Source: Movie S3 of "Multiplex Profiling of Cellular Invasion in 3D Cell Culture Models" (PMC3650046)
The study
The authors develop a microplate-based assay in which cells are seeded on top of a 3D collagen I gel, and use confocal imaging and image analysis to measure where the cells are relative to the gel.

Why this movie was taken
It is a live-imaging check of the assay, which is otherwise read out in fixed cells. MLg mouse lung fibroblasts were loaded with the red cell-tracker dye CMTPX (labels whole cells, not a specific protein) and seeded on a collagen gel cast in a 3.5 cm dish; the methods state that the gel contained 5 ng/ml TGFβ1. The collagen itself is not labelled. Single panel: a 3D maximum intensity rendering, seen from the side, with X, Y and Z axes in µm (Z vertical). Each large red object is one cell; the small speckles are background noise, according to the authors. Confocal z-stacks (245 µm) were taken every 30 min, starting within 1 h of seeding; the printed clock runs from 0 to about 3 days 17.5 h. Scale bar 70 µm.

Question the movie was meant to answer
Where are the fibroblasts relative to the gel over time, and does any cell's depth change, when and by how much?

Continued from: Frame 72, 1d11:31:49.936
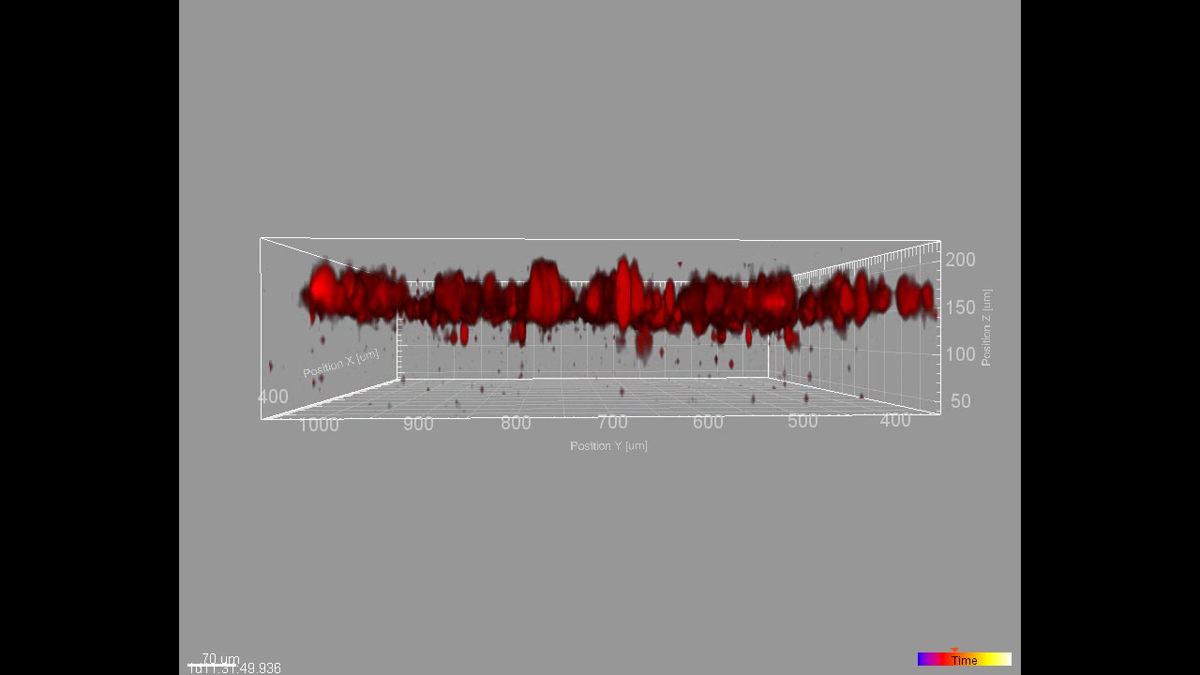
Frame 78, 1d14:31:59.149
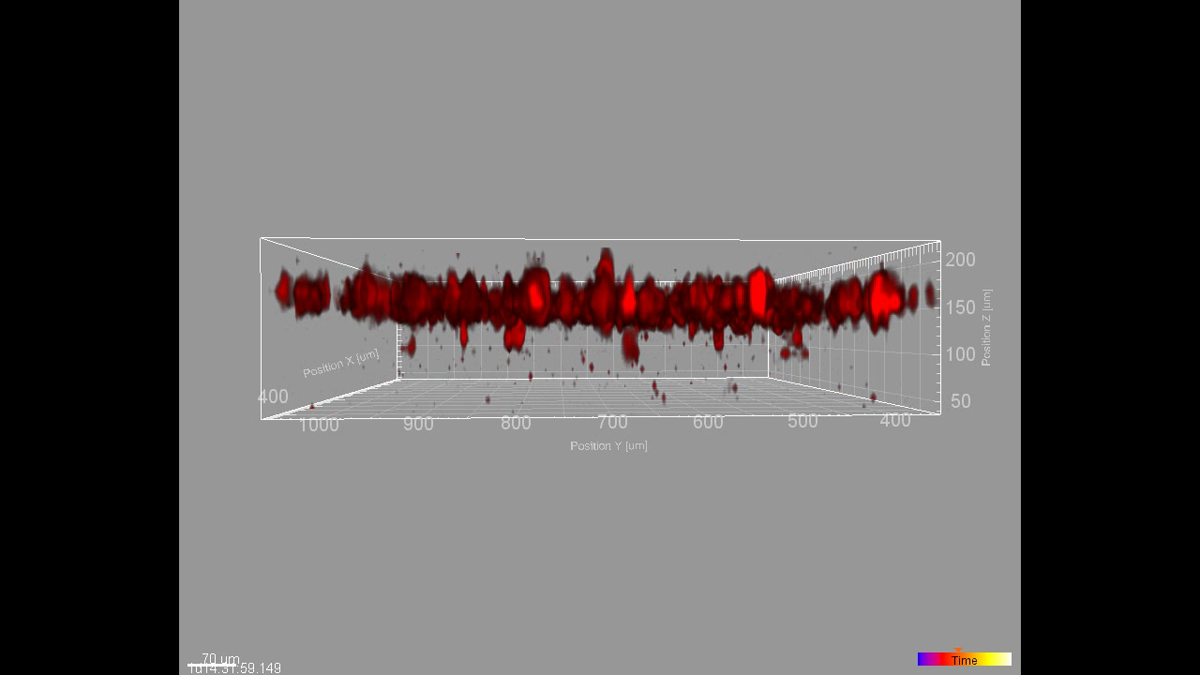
The fibroblasts are mainly spreading sideways just beneath the surface, not driving deeper. A small body leaves the projection near Y 854 and travels in successive steps from about Y 867 to 910, roughly 15 µm/h, while staying at about Z 100–110 µm. Its neighbour holds at Y 855, so this is local movement, not shared drift. The link to the layer has become very faint, so this may be a crawling cell or the moving tip of a long extension. The front probably grips and releases fibres through integrins, following an easy path between them.

The projection near Y 800 broadens and deepens slightly, to about Z 103 µm, as if more cell volume were entering or a second cell had arrived. The deepest body shifts from about Y 668 to 682. Around 1d13:30–14:00 it thins into patches spread over some 30 µm of Y, then gathers again with a faint tip near Z 88 µm, about 10 µm deeper, so a cell can stretch almost out of sight and re-form. The projection near Y 590 keeps its place at about Z 105 µm. The one near Y 512 shifts to Y 505 and lengthens to about Z 97 µm, with small pieces beside it that may be thin processes. The layer's lower edge holds, so most fibroblasts have not entered.

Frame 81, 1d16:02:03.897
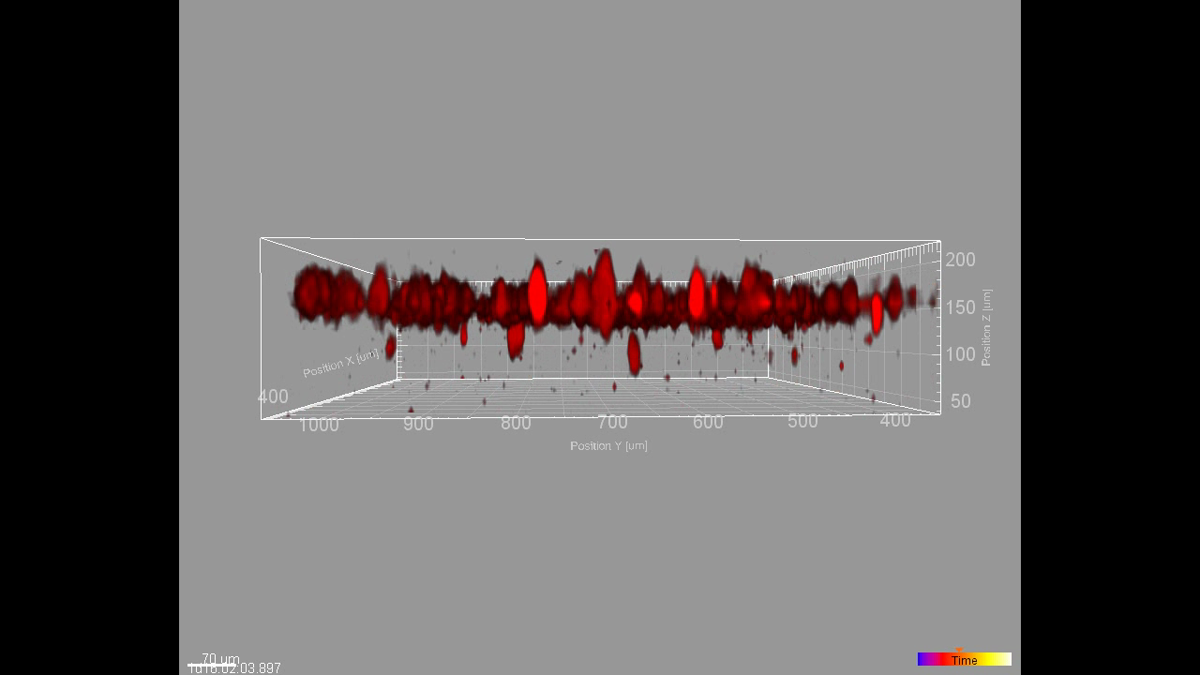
The deepest fibroblast is now truly moving into the collagen, ending its long stall. Near Y 678–682, its lower end holds at about Z 88 µm for the first hour, then drops to about Z 79 µm in the last half hour, with little sideways shift. The body first gathers into a narrow, evenly bright shape with a gap beneath the layer, and its upper end stays near Z 125 µm, so the cell is lengthening rather than bringing its rear along. Probably the front is pulling on fibres through integrins while actomyosin squeezes the body through a pore; a faint undetected link may remain.

The projection near Y 800 deepens more modestly, to about Z 95 µm, still attached. The small body near Y 910 crawls on to about Y 929, about 13 µm/h, at little changed depth. Near Y 420, a bright surface cell's top and bottom both sink by roughly 20 µm as it narrows, making it a candidate new entry, although movement along X could alter apparent height. The body near Y 505–513 lengthens to about Z 90 µm, then shrinks, as in probing. The layer's lower edge holds near Z 133 µm, ruling out bulk sinking over this interval.

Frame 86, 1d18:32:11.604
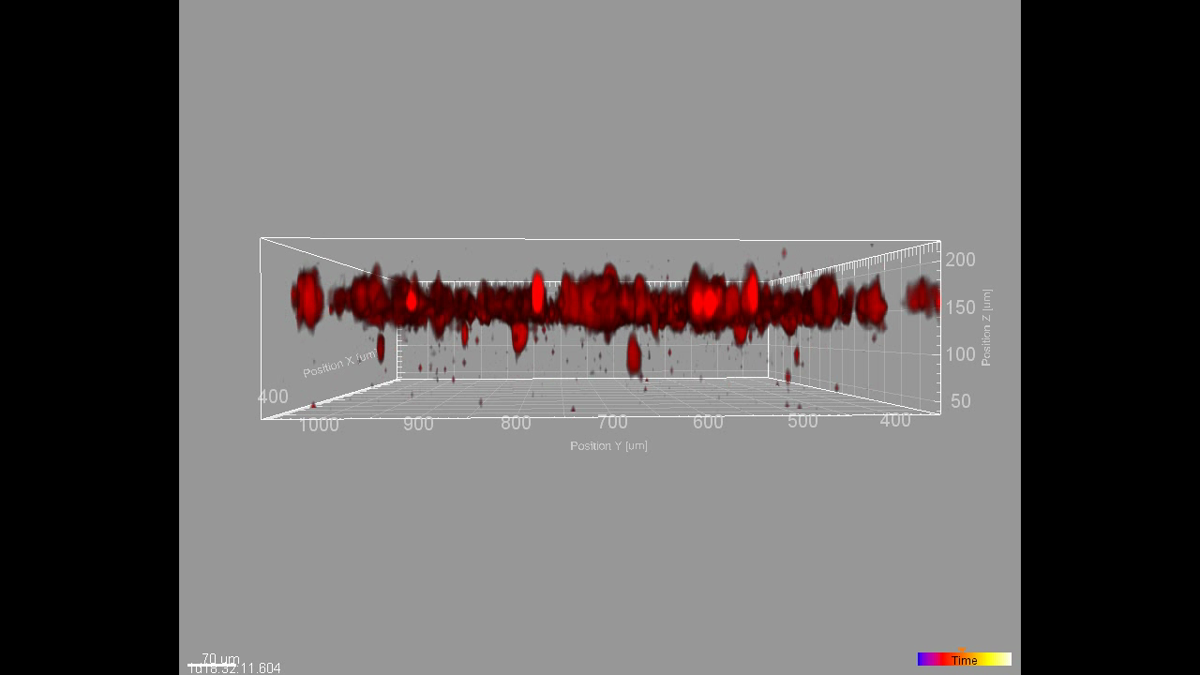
The deepest fibroblast has paused again after its short advance. Near Y 678, its lower end dips to about Z 75 µm between 1d16:30 and 1d17:30, then returns to near Z 80 µm, with a narrow gap still beneath the layer. Invasion is therefore stepwise: the cell probably holds its fibres through integrins while the nucleus, or slow matrix cleavage, limits the next step.

Other entries also gain little depth. The crawler near Y 929 slows, reaching about Y 940, while the projection near Y 800 dips to Z 91 µm and comes back to about Z 100 µm. The projection near Y 590 moves step by step to about Y 564 and becomes shallower, from Z 106 to 112 µm. The body that crawled to Y 855 yesterday's way of travel has ended: it has not moved for some 7 h. The small body near Y 506 persists throughout, so it is probably cellular rather than noise.

The candidate near Y 420 was not a lasting entry: no such low body remains half an hour later, and a similarly bright cell lies at layer depth near Y 440. Surface cells keep rearranging, opening gaps near Y 990 and 390. The tops of the layer begin to come down while its lower edge holds, so cells may be flattening further, although fading CMTPX would look alike.

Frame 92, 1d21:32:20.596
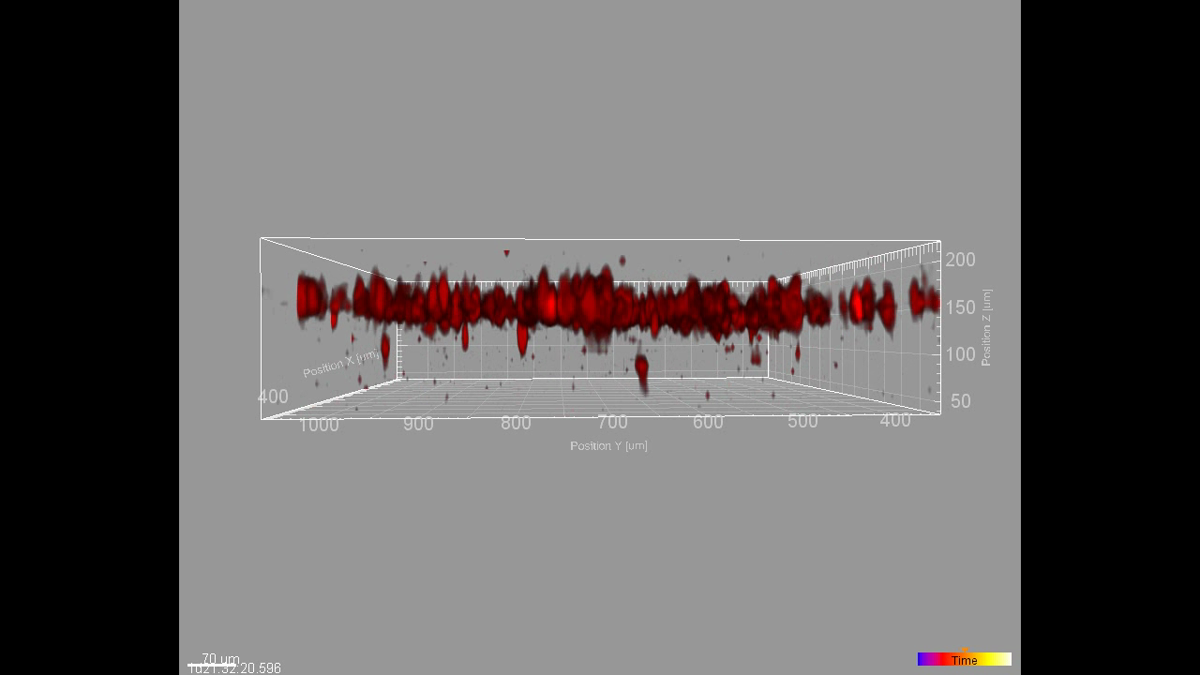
The deepest fibroblast is now translocating bodily through the collagen rather than only stretching into it. Its upper end drops first, by about 1d19:30, while the lower end stays near Z 80 µm, so the rear catches up. The front then extends to about Z 70 µm by 1d21:00, and in the last half hour both ends step down, leaving the cell at about Z 60–105 µm near Y 670. Both ends have fallen about 20 µm, and the gap below the layer widens to roughly 30 µm, making a lasting hidden link less likely. This inchworm order probably reflects rear adhesion release and actomyosin contraction, followed by new integrin grip ahead. The tapering lower tip would suit a leading protrusion entering a pore.

The entries near Y 935, 855 and 800 hold their depth. The projection near Y 565 is not lost but swings back to about Y 589, reaching only Z 112–114 µm, so it keeps probing the same stretch without committing. Bright, tall surface cells near Y 555–605 become lower and dimmer after about 1d19:30, possibly respreading. The layer's lower edge holds near Z 132 µm, so this descent is local invasion.

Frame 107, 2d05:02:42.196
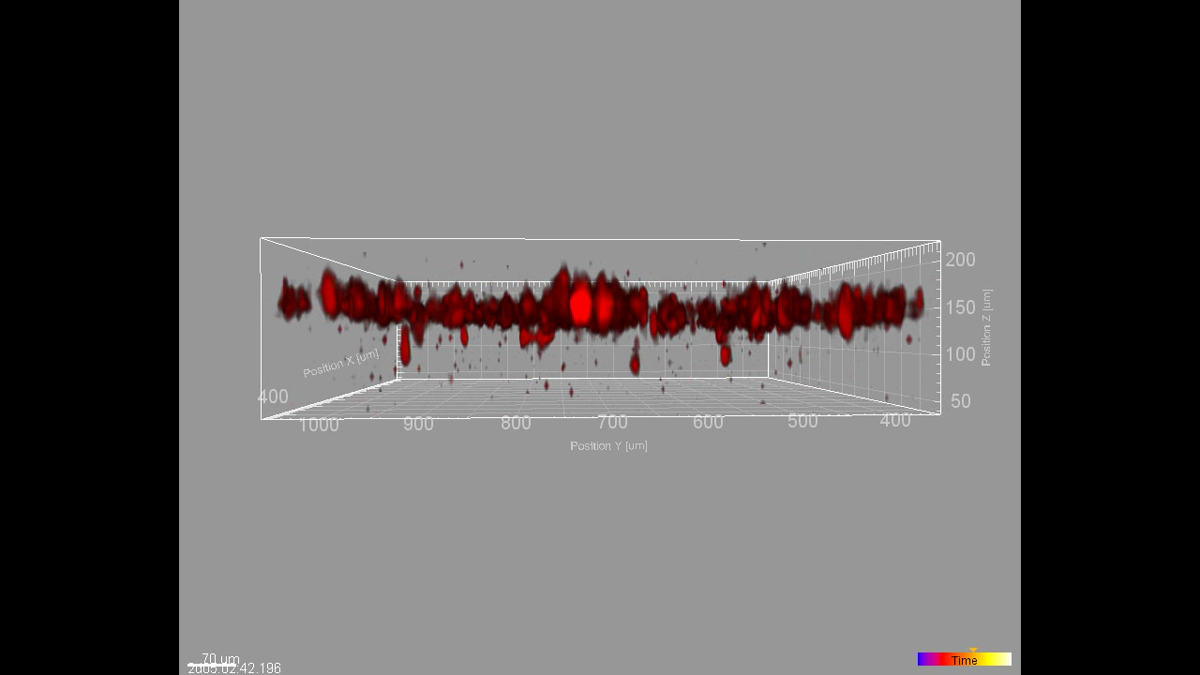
The deepest fibroblast does not hold its new depth. The tip near Z 60 µm is drawn back to about Z 73 µm within half an hour, so it was a brief probe. The body then fades to fragments at 1d23:00, shows again as a thin strand at Z 72–110 µm near Y 681 half an hour later, and spreads into faint patches at about Z 90 µm between Y 680 and 715 until about 2d02:30. By 2d04:30–05:00 a compact body is back near Y 677–680 at about Z 80–105 µm. Probably one cell repeatedly stretched thin between fibres, leaving too little CMTPX per spot to show well, then contracted. Fragmentation, or replacement by another cell, remains possible because identity is uncertain while it is dim.

Another entry grows near Y 585, from small bodies first seen around Y 556–580 to a thinly attached cell reaching Z 88 µm. The projection near Y 800 flattens into a broad, shallower shape near Y 760–795, so it spreads beneath the layer instead of descending. The entry near Y 937 crawls without a break to Y 915 between 2d02:30 and 2d04:00 and thickens, while a second, new since about 1d23:30 near Y 882, moves toward it to Y 901. Two bright surface neighbours near Y 710–735 could be daughters, but their brightness fluctuates. The layer's tops sink by a few more micrometres while its edge stays near Z 131 µm.

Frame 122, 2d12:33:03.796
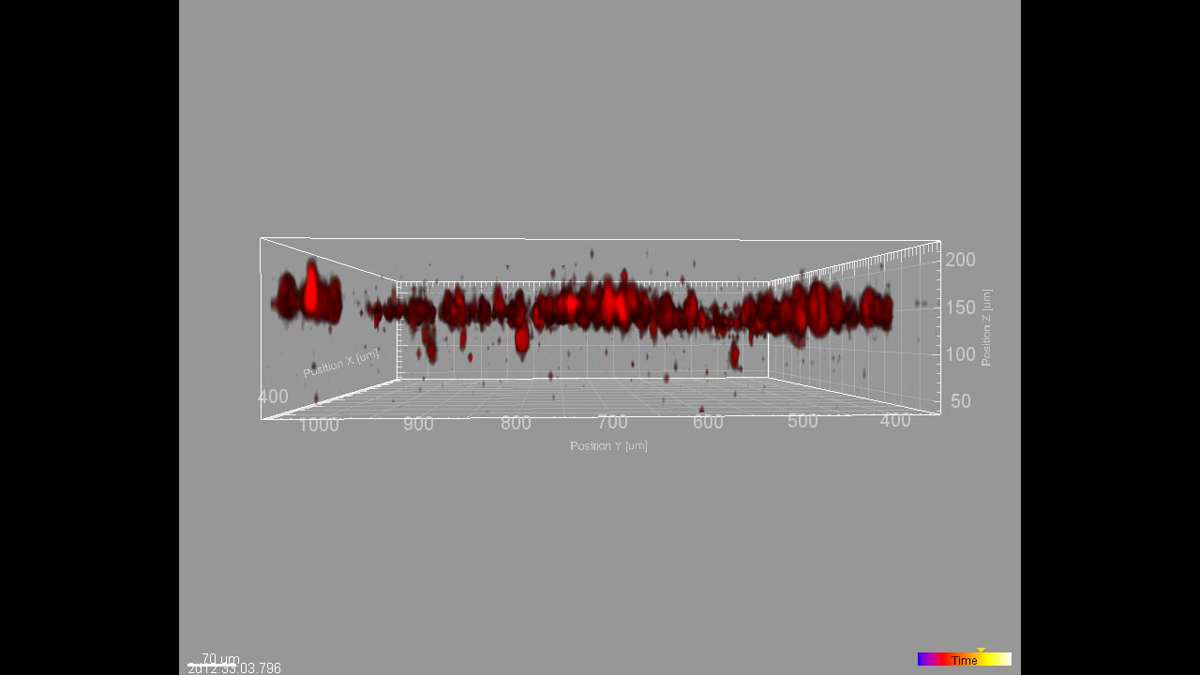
Single fibroblasts still enter the collagen reversibly, and the deepest position changes hands. The cell near Y 677 breaks into dim patches by about 2d06:00 and is no longer distinguishable by 2d07:30, with no compact body returning there. It may have stretched too thin for its CMTPX to show, moved away or retracted; death is also possible. Meanwhile, the entry near Y 580 broadens and fades, then reappears by about 2d09:00 as a compact body near Y 570, clear of the layer. It stays at roughly Z 85–115 µm through 2d12:30, so it has probably released its rear and stalled, held by integrin grip and tight pores.

The broad shape near Y 760–795 gathers into a thicker body near Y 793, reaching about Z 98 µm. The entry near Y 913 shifts to about Y 888 at unchanged depth. The bright surface neighbours noted earlier appear to coalesce and then dim, weakening the division reading. Surface cells open a wide gap near Y 960, but most remain in the layer.

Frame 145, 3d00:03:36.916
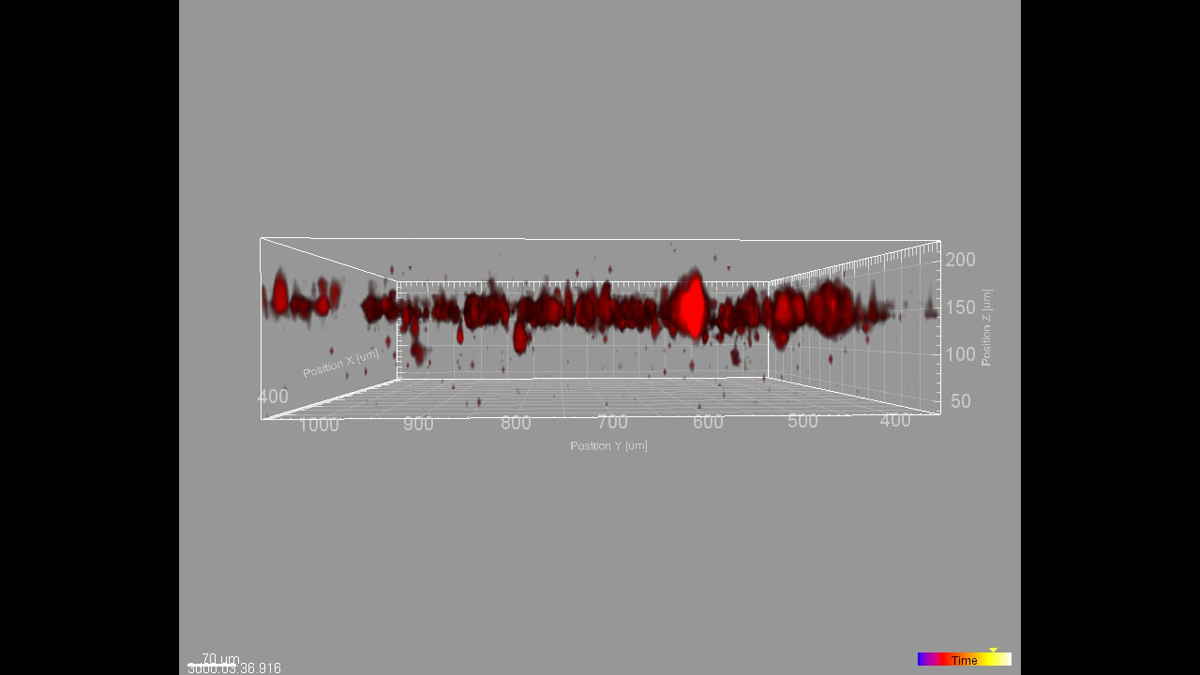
Fibroblast entry into the collagen remains shallow and reversible, with no cell passing the earlier depth limit. A compact body appears near Y 683 by about 2d14:30 and, at 2d15:00–16:00, lies near Y 683–688 at roughly Z 80–112 µm, clear of the layer. It fades to patches near Y 685–700, gathers again near Y 673 at 2d22:00 (about Z 86–116 µm), and is gone from view by 2d23:00. This repeated fading and re-forming in one place fits a single cell that stretches too thin for its CMTPX to show and then contracts, although a different cell could occupy the site.

The body near Y 570 reaches about Z 80 µm by 2d13:30–16:30, becomes small and patchy from about 2d18:00, then is compact again at 2d22:00–3d00:00 with its front near Z 88 µm, so it too probably lengthened along X and contracted without moving on.

The entry near Y 793 keeps its depth, whereas the one near Y 888 shifts to about Y 900 and thins at its link to the layer. A new projection near Y 502, reaching about Z 98 µm by 2d16:00, moves to about Y 524 and shortens. A surface cell near Y 615–625 brightens and swells both upward and downward by 3d00:00. That suggests rounding, perhaps before division, or overlapping cells, with blur extending its apparent depth; it is not clear invasion. Most cells stay in the layer.

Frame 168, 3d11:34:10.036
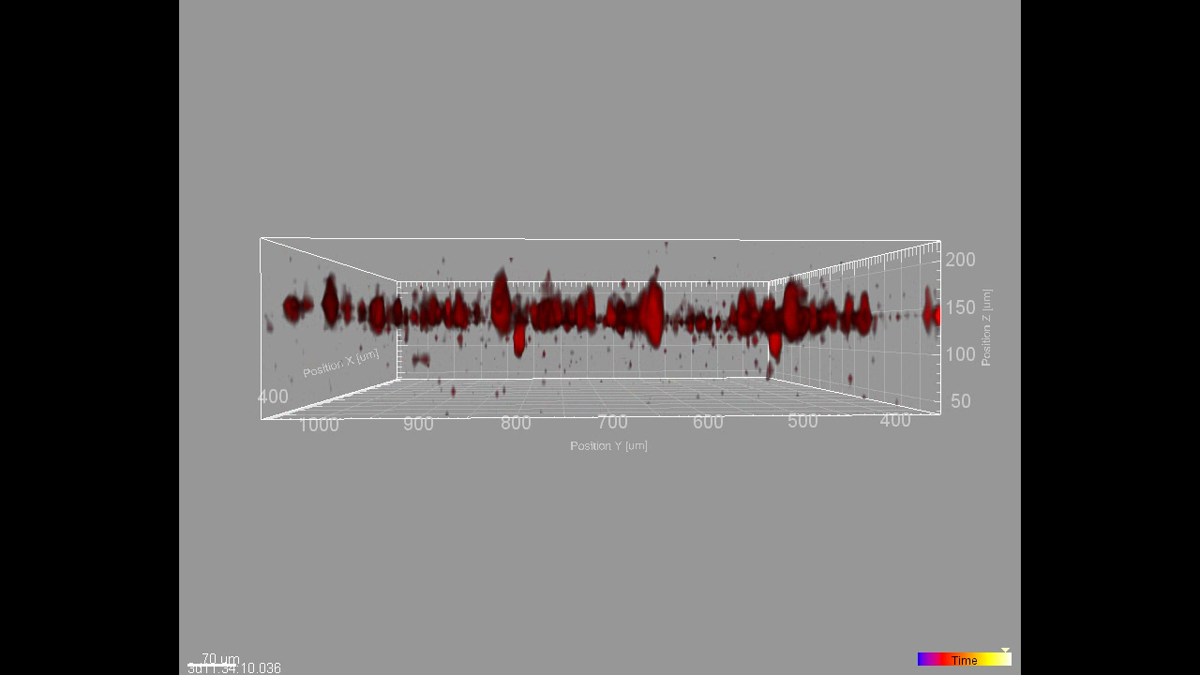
The fibroblasts still invade only as single cells, with most remaining on the surface. Near Y 525–530, a projection already reaching about Z 108 µm persists and, mainly in the last 2 h, narrows and extends to roughly Z 95 µm, still attached. Its front is probably pulling into a pore through integrins while the bulkier rear lags. The entry near Y 793–807 holds at about Z 100 µm, whereas the one near Y 900 fades after about 3d07:30 and ends as a small, flat body, clear of the layer at about Z 95 µm. That could be a cell aligned along fibres or a remnant.

The small body near Y 570 is the one that goes deeper: it drifts to about Y 556 by 3d06:00 and Y 547–550 by 3d07:30–08:30, its front moving from about Z 85 to 75–80 µm with no link to the layer visible, and is then hard to follow. A dim body shows again near Y 680 at 3d04:30–05:30 (front about Z 83 µm) and thins into patches near Y 690–700 before disappearing.

The bright cell near Y 615 narrows by 3d02:00, then dims and crawls to about Y 657, leaving a sparse stretch behind. Temporary rounding fits, but no daughters are resolved. Its lower end fluctuates without steady descent, so it is still not clear invasion. Briefer brightening near Y 815 and 470 may also be rounding. The layer's edge stays near Z 130 µm.

